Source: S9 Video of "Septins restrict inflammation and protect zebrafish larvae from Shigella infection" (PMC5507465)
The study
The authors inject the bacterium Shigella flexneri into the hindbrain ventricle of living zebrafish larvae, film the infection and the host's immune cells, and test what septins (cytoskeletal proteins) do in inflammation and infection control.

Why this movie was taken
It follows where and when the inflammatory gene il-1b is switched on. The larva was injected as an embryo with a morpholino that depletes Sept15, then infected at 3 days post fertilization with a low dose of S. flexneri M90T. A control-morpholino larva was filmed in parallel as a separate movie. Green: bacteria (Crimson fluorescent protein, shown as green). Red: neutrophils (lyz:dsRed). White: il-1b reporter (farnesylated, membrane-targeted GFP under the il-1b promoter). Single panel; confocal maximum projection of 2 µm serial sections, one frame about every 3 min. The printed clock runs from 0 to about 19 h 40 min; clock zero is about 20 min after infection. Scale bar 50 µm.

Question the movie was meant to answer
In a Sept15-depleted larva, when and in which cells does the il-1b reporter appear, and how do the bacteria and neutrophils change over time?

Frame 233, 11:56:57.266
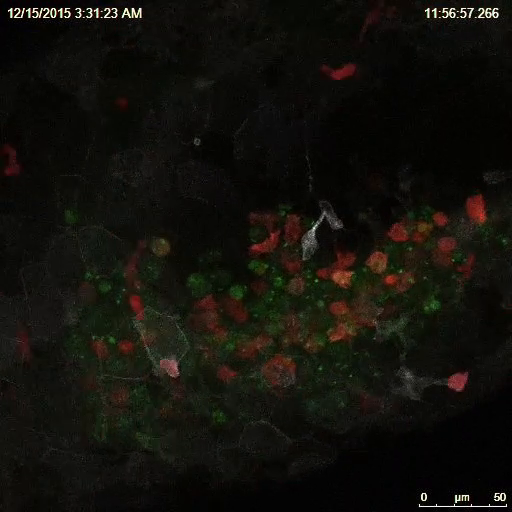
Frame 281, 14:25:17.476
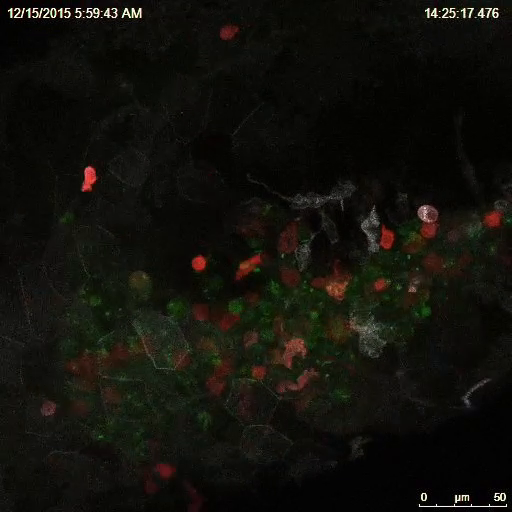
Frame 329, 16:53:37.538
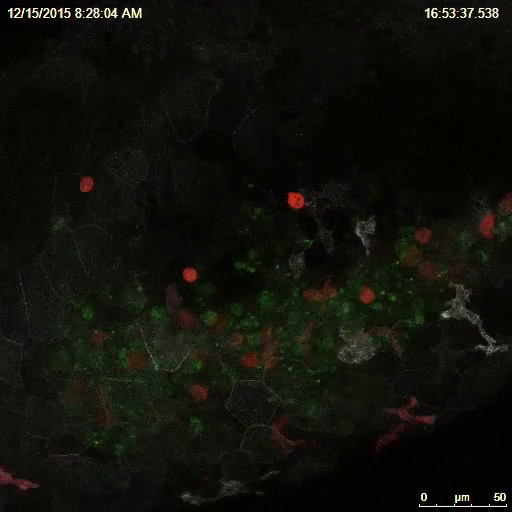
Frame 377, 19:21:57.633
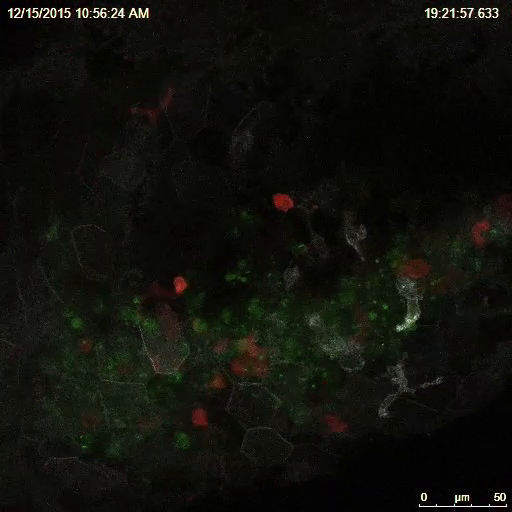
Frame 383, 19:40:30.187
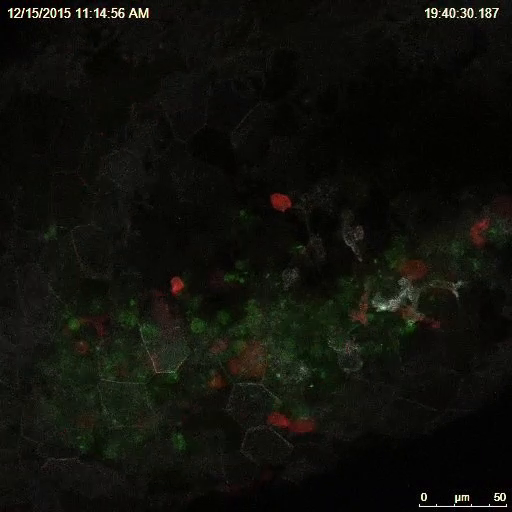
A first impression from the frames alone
Reporter-positive, macrophage-like cells arrive at one border, stop for good and fade in place. Seen: a branched il-1b-positive cell arrives by 9 h 38 min and others join by about 14 h. Instead of moving on, they keep nearly fixed positions to 19 h 40 min while their signal weakens, especially the two-lobed and long-tailed cells. Similar cells at the lower right margin keep crawling and changing shape. Inference: this border may trap, exhaust or kill reporter-positive phagocytes, or they may have switched to a settled, reporter-off state. Lasting immobility in one place and free motility about 50 to 100 µm away is not explained by the background.

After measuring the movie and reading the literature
Crawling immune cells freeze at the infection's edge
In one infected Sept15-depleted zebrafish larva, three of three followed immune cells with the inflammation reporter on crawled to the upper edge of the infection, stopped within minutes and stayed 5 to 10 hours, drifting with nearby debris; they may have died there, but no test for death was made.

What cannot be tested comes first: there is no death dye, macrophage marker or z-stack, and no second Sept15 larva with the il-1b reporter. The arrest is seen; its cause is not.

Three of three branched, dsRed-negative, il-1b-positive cells picked by the first reader come to a stop at the upper edge of the lesion. The first crawls in at frames 182-188, takes a two-lobed form with a long tail, and is locked by about 191. The long-tailed cell does so at 256-265, and the third at 270-273. Frame-to-frame similarity falls to 0.1-0.4 on arrival and recovers to 0.95 or more within about ten minutes.

The same cells remain to frame 382 in full-rate tracking, while motile reporter-positive cells in the movie move about 2.3 um/min. The first reader's main refutation, replacement by other cells, is not supported. But the cells are not fixed: they slide 11-24 um, and over the last hours three of four tracked objects move like three green debris clumps. One of the three cells also slowly reshapes.

Fading is real but uneven. Two objects brighten for one to two hours before dimming, one lobe barely fades, and the long-tailed trace is spoiled by an overlying neutrophil. A skin cell stays steady, yet red and green also fall in the area, so depth or regional dimming may contribute.

Death in place is the best explanation, at about 60%. The cells do not move again, and drift like debris. One reporter-positive neutrophil stopped at the same edge, rounded up and lost its red content between two frames. That is one event in another cell type; none of the three branched cells rounded or burst. Living, stuck or settled macrophages remain a serious rival.

Border specificity is relative. Reporter-positive pixels there were 89-100% stationary in 7 of 8 samples, against 1-38% in 7 of 8 at the lower right; both regions had an exception, and the border share fell to 39% at frame 351. In control S8 such cells are few and did not lock, but it is one larva that cleared its bacteria, so nothing Sept15-specific follows.

The source paper reports phagocyte death, caspase-1 activity and failure to engulf dying macrophages, not this arrest. The nearest opened paper describes wound neutrophils that stop, round up and burst; Shigella-induced macrophage death in zebrafish is known. What is left is a modest new case: hours-long arrest, in outstretched shape, of three il-1b-positive cells.

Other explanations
1) Living but settled or stuck macrophages, perhaps with il-1b switched off: 30%. For: outstretched shapes, early brightening in 2 objects, slow reshaping of 1 of 3. Against: no resumed movement in 5-10 h, drift with debris.
2) Pure mechanical trapping at a wall or gap, cell fate aside: compatible with either; untested without z.
3) Lining cells switching on in place: rejected for the two-lobed and long-tailed cells, seen crawling in; the third is not directly shown.
4) Successive different cells: not supported; continuous full-rate tracking.
5) Artefact: duplicated frames excluded because other cells move in the same frames. Global bleaching not supported by the steady skin cell, though that cell may be making new reporter. Depth loss remains possible for part of the fade, not for the stop.
6) Effect of Sept15 loss versus of uncontrolled bacteria: cannot be separated.

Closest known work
Nearest opened: PMC8298094 (passages): at a sterile wound a pioneer neutrophil stops, rounds up and violently releases its content. Same: the order of events in our single reporter-positive neutrophil. Differs: the three branched cells neither round nor burst.
PMC5507465 (source, opened): phagocyte death and poor clearance of dying macrophages; not this arrest.
PMC3764221 (opened, passages): Shigella-dependent macrophage death and neutrophil scavenging of dead macrophages in zebrafish. Differs: blood infection, infected macrophages.
PMC7181687 (opened, passages): pyroptosis of Mycobacterium-infected zebrafish macrophages; different pathogen, no arrest with kept shape in the passages read.
PMC12830592 (not opened, abstract opening only): leukocyte death pathways with Salmonella.
Left as new: timing and shape of arrest of three il-1b-positive, dsRed-negative cells at one lesion edge, and their persistence for hours.

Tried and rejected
Successive cells and lining-cell origin. Stage drift: a nearby skin cell shifts ~5 px, the tracked objects 20-42 px. Global bleaching as sole cause of fading. The whole-field stationary share as a genotype comparison: dropped as quantitative evidence, since static skin cells enter the Sept15 mask. Single-slope fade rates: replaced by time courses. The claim that the stopped cells have no visible bacterial load was dropped: not measured.

